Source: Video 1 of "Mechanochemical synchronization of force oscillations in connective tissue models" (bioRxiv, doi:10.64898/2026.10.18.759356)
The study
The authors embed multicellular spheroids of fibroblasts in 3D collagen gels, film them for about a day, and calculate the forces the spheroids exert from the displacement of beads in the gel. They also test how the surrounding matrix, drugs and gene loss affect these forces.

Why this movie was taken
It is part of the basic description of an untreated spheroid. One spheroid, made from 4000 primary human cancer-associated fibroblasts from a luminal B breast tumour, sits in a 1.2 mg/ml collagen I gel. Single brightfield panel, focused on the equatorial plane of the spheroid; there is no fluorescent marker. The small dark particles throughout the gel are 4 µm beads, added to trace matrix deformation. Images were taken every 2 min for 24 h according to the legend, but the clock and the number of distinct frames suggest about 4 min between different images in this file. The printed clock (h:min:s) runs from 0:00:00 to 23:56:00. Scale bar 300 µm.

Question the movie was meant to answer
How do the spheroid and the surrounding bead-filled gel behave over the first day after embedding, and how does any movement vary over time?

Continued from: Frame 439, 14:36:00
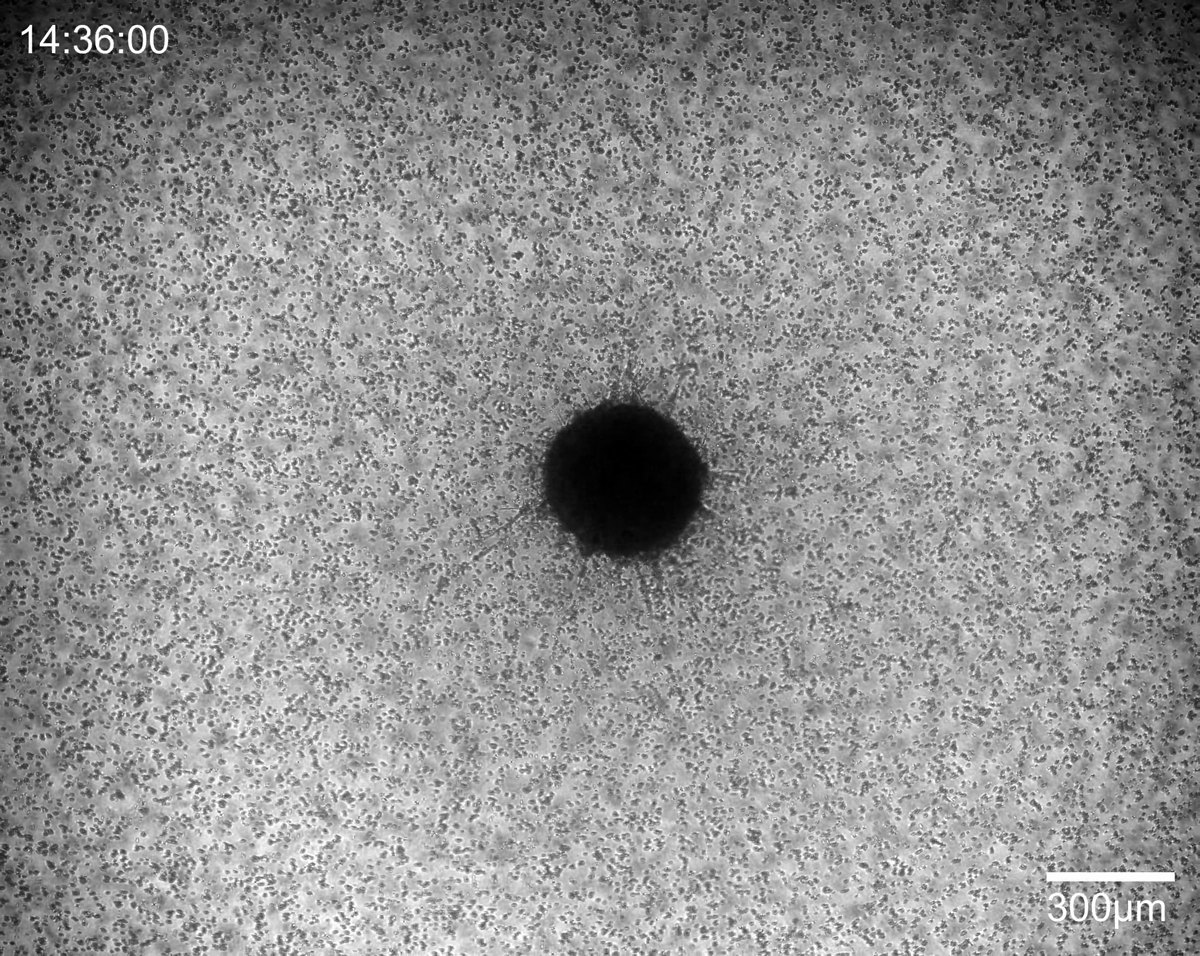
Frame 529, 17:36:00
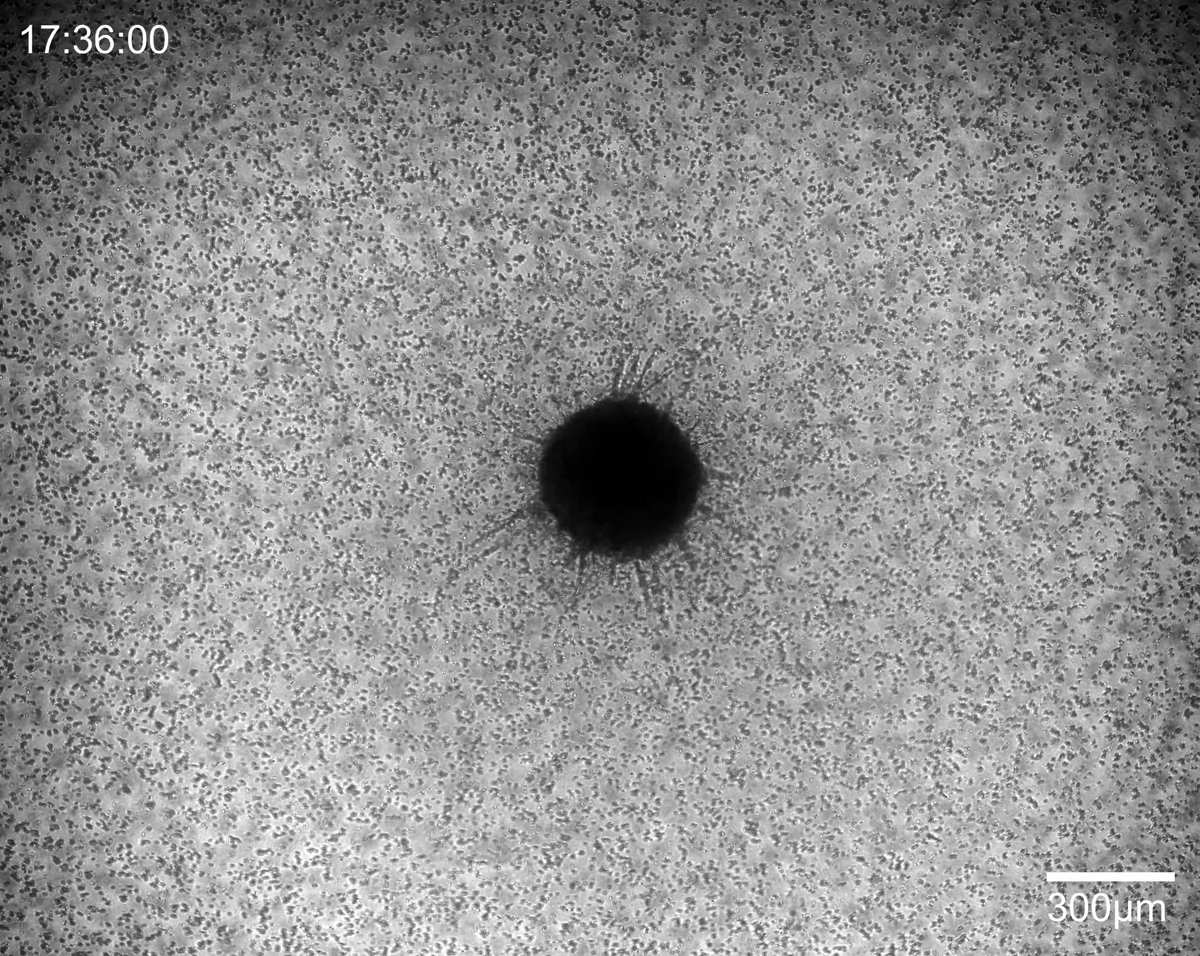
The spheroid keeps pulsing as its rim fibroblasts extend side by side. Eight releases, every 20–28 minutes, let the gel spring out by about 2–4 µm, and it is pulled in again each time, for a net approach of nearly 20 µm. The rhythm has not weakened as outgrowth increases, so cells hold and renew their traction while they extend.

At the upper pole, closely spaced, nearly parallel processes lengthen into a fan reaching roughly 100 µm by 17:36. Cells probably share fibres aligned by earlier pulling. Beside it, the separate spike on the upper-right shoulder persists and stretches. By about 17:00 it forms a thin, broken line from the rim to a dark body, and by 17:36 that body lies about 170 µm out with only a weak link to the rim. A cell is probably working its way out along this track, though beads on a fibre could add to the line.

The bulge on the lower rim narrows after about 15:36 into a thin process, supporting a cell starting outward. The long lower-left process persists and looks thicker or split near its base, probably because a cell body or second protrusion has entered it. The spheroid shifts about 10 µm toward this side relative to the gel, consistent with uneven traction.

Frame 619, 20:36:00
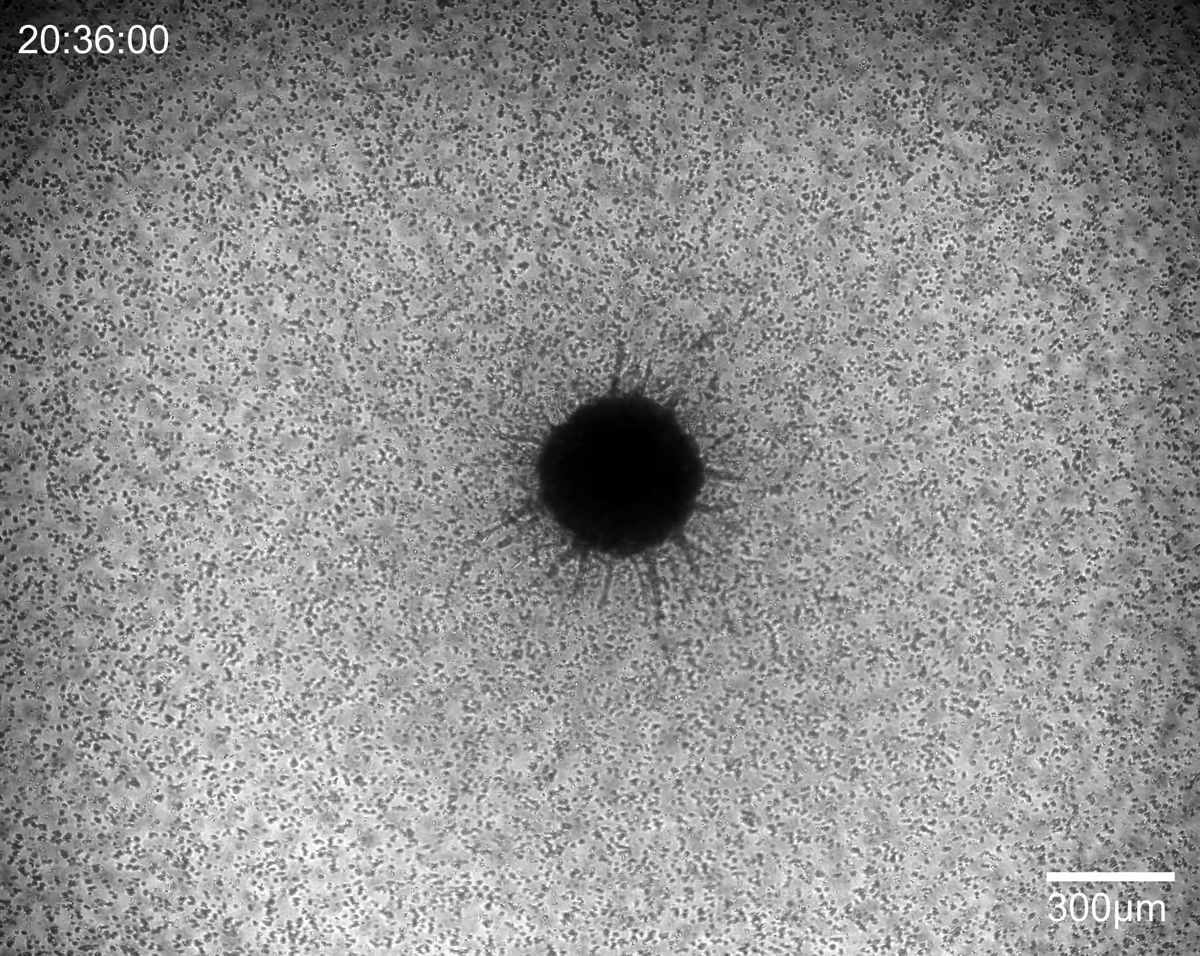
One fibroblast has probably pulled away from the spheroid, while others extend around most of the rim. Beyond the upper-right shoulder, the dark body becomes a distinct spindle by about 17:52, with a short stub left at the rim and a gap between them. Until about 19:00 it advances outward to roughly 200–220 µm from the rim, although beads on other sides are coming in. Beads clumped on a bundle should travel with the gel, so a migrating cell is the likelier reading; a thin connection outside the focal plane is not excluded. Nearby beads also stop approaching for a while, as if this track had lost some of its pull. Later the body blurs and is carried slightly inward.

From about 19:36, lower-rim processes multiply and thicken, one reaching roughly 150 µm by 20:36, while more appear on both flanks. Cell bodies have probably begun moving into some of them. The fan resolves into one dominant process with shorter neighbours, and the long lower-left line becomes less continuous as shorter, thicker strands replace it; defocus could hide parts.

Whole-gel releases continue unabated, seven of about 2.5–3.5 µm every 20–28 minutes, with a net approach of roughly 20–25 µm. The spheroid does not compact.

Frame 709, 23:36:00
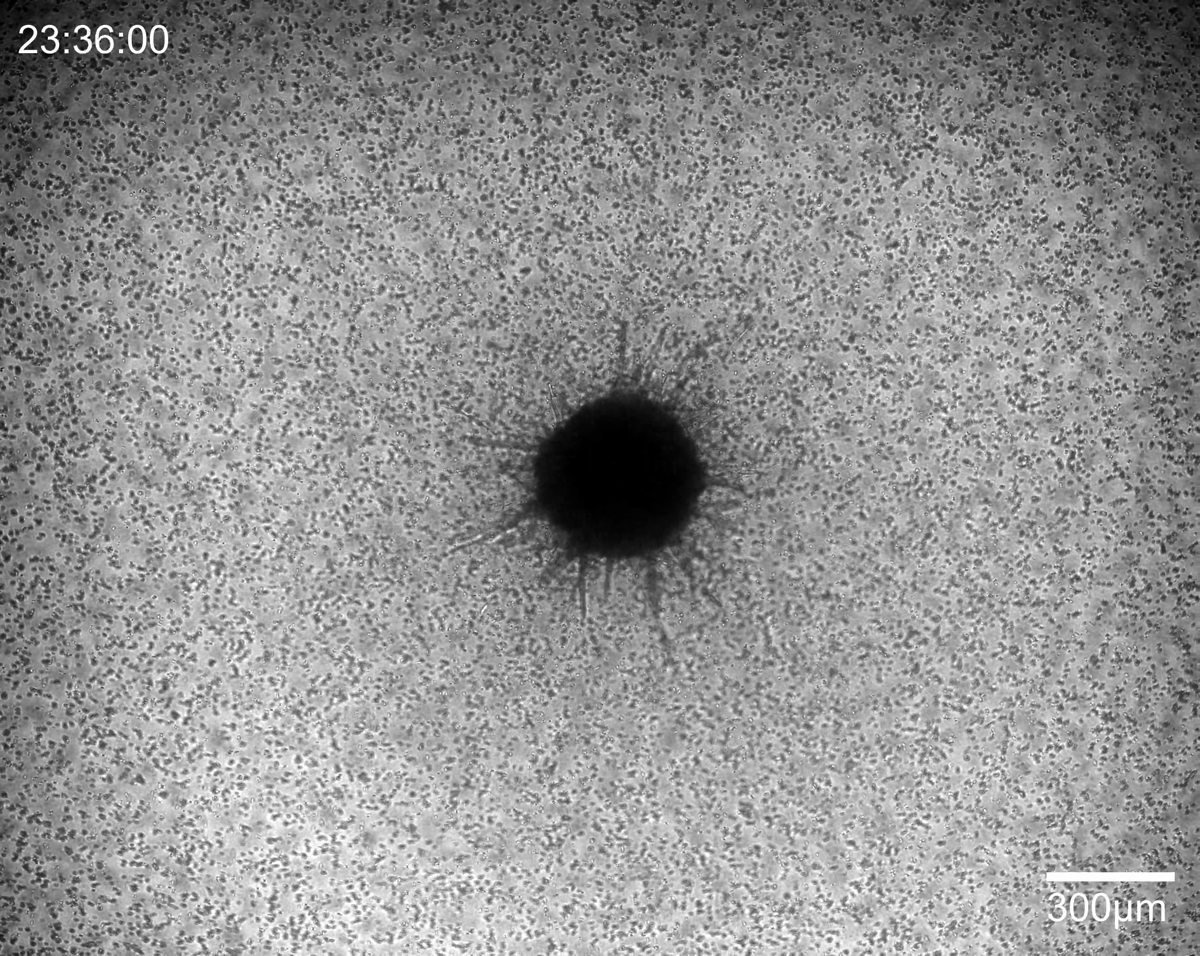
The rim fibroblasts turn short outgrowths into longer strands while the spheroid goes on contracting in pulses. Seven releases, every 24–28 minutes, push the whole gel out by about 3–4 µm, among the largest of the day, and the net approach is still about 15 µm, or 5–6 µm/h. Outgrowth and coordinated pulling therefore run side by side.

On the lower rim, the dominant process grows from about 150 to just over 200 µm, mostly by 22:08, and a neighbour sharpens to about 140 µm. The long lower-left strand becomes continuous again from about 22:08, reaching roughly 200 µm. It lies close to its earlier line but at a somewhat shallower angle, which suggests use of a nearby or shifted collagen track, though refocusing could contribute. The process above the spheroid lengthens to about 150 µm, and left-flank processes also extend.

The body beyond the upper-right shoulder is now blurred and moves slightly inward with the gel, while new processes from the rim reach toward it. It may be a cell that followers are approaching along the same track, but its link to the rim cannot be resolved.

The spheroid is perhaps 10–15 µm wider, more consistent with cells spreading outward than with compaction, though crowded beads exaggerate its border.

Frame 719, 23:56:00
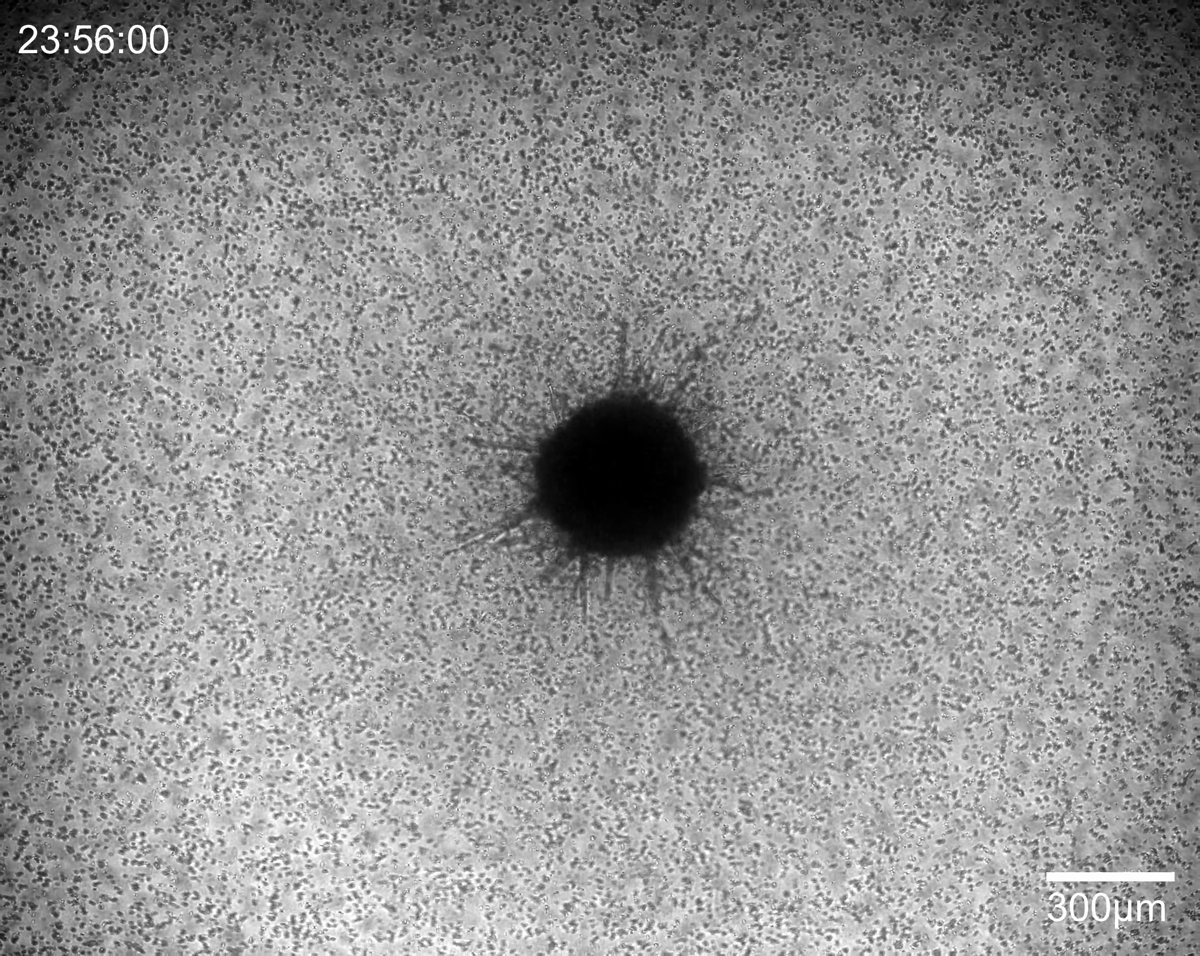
The spheroid ends the day in the pulling phase of its cycle. After the release at 23:28–23:32, the cells draw the gel back in: beads on all sides approach by about 4–5 µm in these 20 minutes, quickly at first (about 2 µm in the image interval ending at 23:36, just before this note's start) and then at about 0.7 µm per image. The movement is small but clearly inward, and the absence of recoil here is expected, since the recent releases have come about 25 minutes apart and the next would fall around the end of the recording. Sustained actomyosin tension that is briefly let go and rebuilt explains this better than a gel at rest.

The strands below, above and on the lower-left flank stay on the same tracks at nearly the same length, so outgrowth is slow on the scale of one contraction cycle. Far beyond the upper-right shoulder, roughly 260 µm from the rim, a thin straight process shortens or slips out of focus beside a dark, elongated body. It could be the trailing or leading process of an invading cell, but its connection to the spheroid cannot be resolved. Twenty minutes covers less than one full cycle, so it says nothing about whether the longer trend has slowed.

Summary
Cancer-associated fibroblasts at the spheroid rim anchor to collagen and draw the network inward in repeated cycles of slow pulling and sudden, shared release. The likely machinery is integrin adhesion coupled to actomyosin, but neither is labelled here. Pulling starts at once: by 1:08 beads 170–320 µm from the rim have come in by about 40 µm. It is fastest first (about 35 µm/h), slows to about 5 µm/h near 8:36–11:36, then continues at 5–7 µm/h to the end without a plateau. About fifty times the gel springs outward on all sides within one or two images. These releases are about 1 µm in the first hours and 2–4 µm from about 4:00. Fine bristles fringe the rim by 1:08, radial processes are clear from about 4:20, a streak spans 200 µm or more by 14:36, and strands surround most of the spheroid by 20:36. One spindle-shaped cell probably separates at the upper-right shoulder at about 17:40–17:52. The dark body widens from about 345 to 390 µm, so gel contraction is not accompanied by spheroid compaction.

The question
The movie answers this well for movement. The gel moves inward on all sides, superimposed on rhythmic reversals. Intervals are 24–32 minutes at 3:00–8:30, lengthen to 32–40 minutes around 8:52–11:20, and average about 25 minutes afterwards. Each release is abrupt; re-pulling is fastest just afterwards and then fades. Every release reaches all directions, and its size changes little between 50 and 750 µm from the rim, which rules out stage drift. The rim also moves outward by about 1 µm, so the spheroid itself relaxes slightly. Images every 4 minutes are too coarse to show whether a release starts at one place and travels round. Displacement alone does not give force.

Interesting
First, several thousand cells release and rebuild traction nearly together. Collective twitching is known from luminal B breast cancer cell spheroids, where its origin was unexplained (PMC7192581). Calcium cycles in single myofibroblasts on substrates take about 65–84 s (PMC3653915), much faster than this rhythm, so they alone do not set it. Cells could be coupled through the strained collagen, through direct contacts or through a diffusing signal. In the study's matrix comparison, a spheroid in the same collagen concentration pulses, whereas beads around those in GelMA and Matrigel show no comparable reversals; this fits a role for the matrix without proving it. Faster imaging with calcium or myosin reporters, and blocking of cell contacts, would separate these.

Second, the recoil barely weakens with distance. Strain-stiffened collagen is known to flatten the decay of deformation (PMC7192581), so stretched fibres probably carry the pulses far. Fibre imaging and a gel that does not stiffen would test it.

Third, outgrowth accompanies pulsing rather than replacing it. Early pulling may align tracks for later strands; the order is clear, the causal link a guess. The separated spindle moves outward while beads elsewhere come in, which supports a migrating cell, but a thin link outside the focal plane remains possible. Sparse cell labelling with z-stacks would settle it.

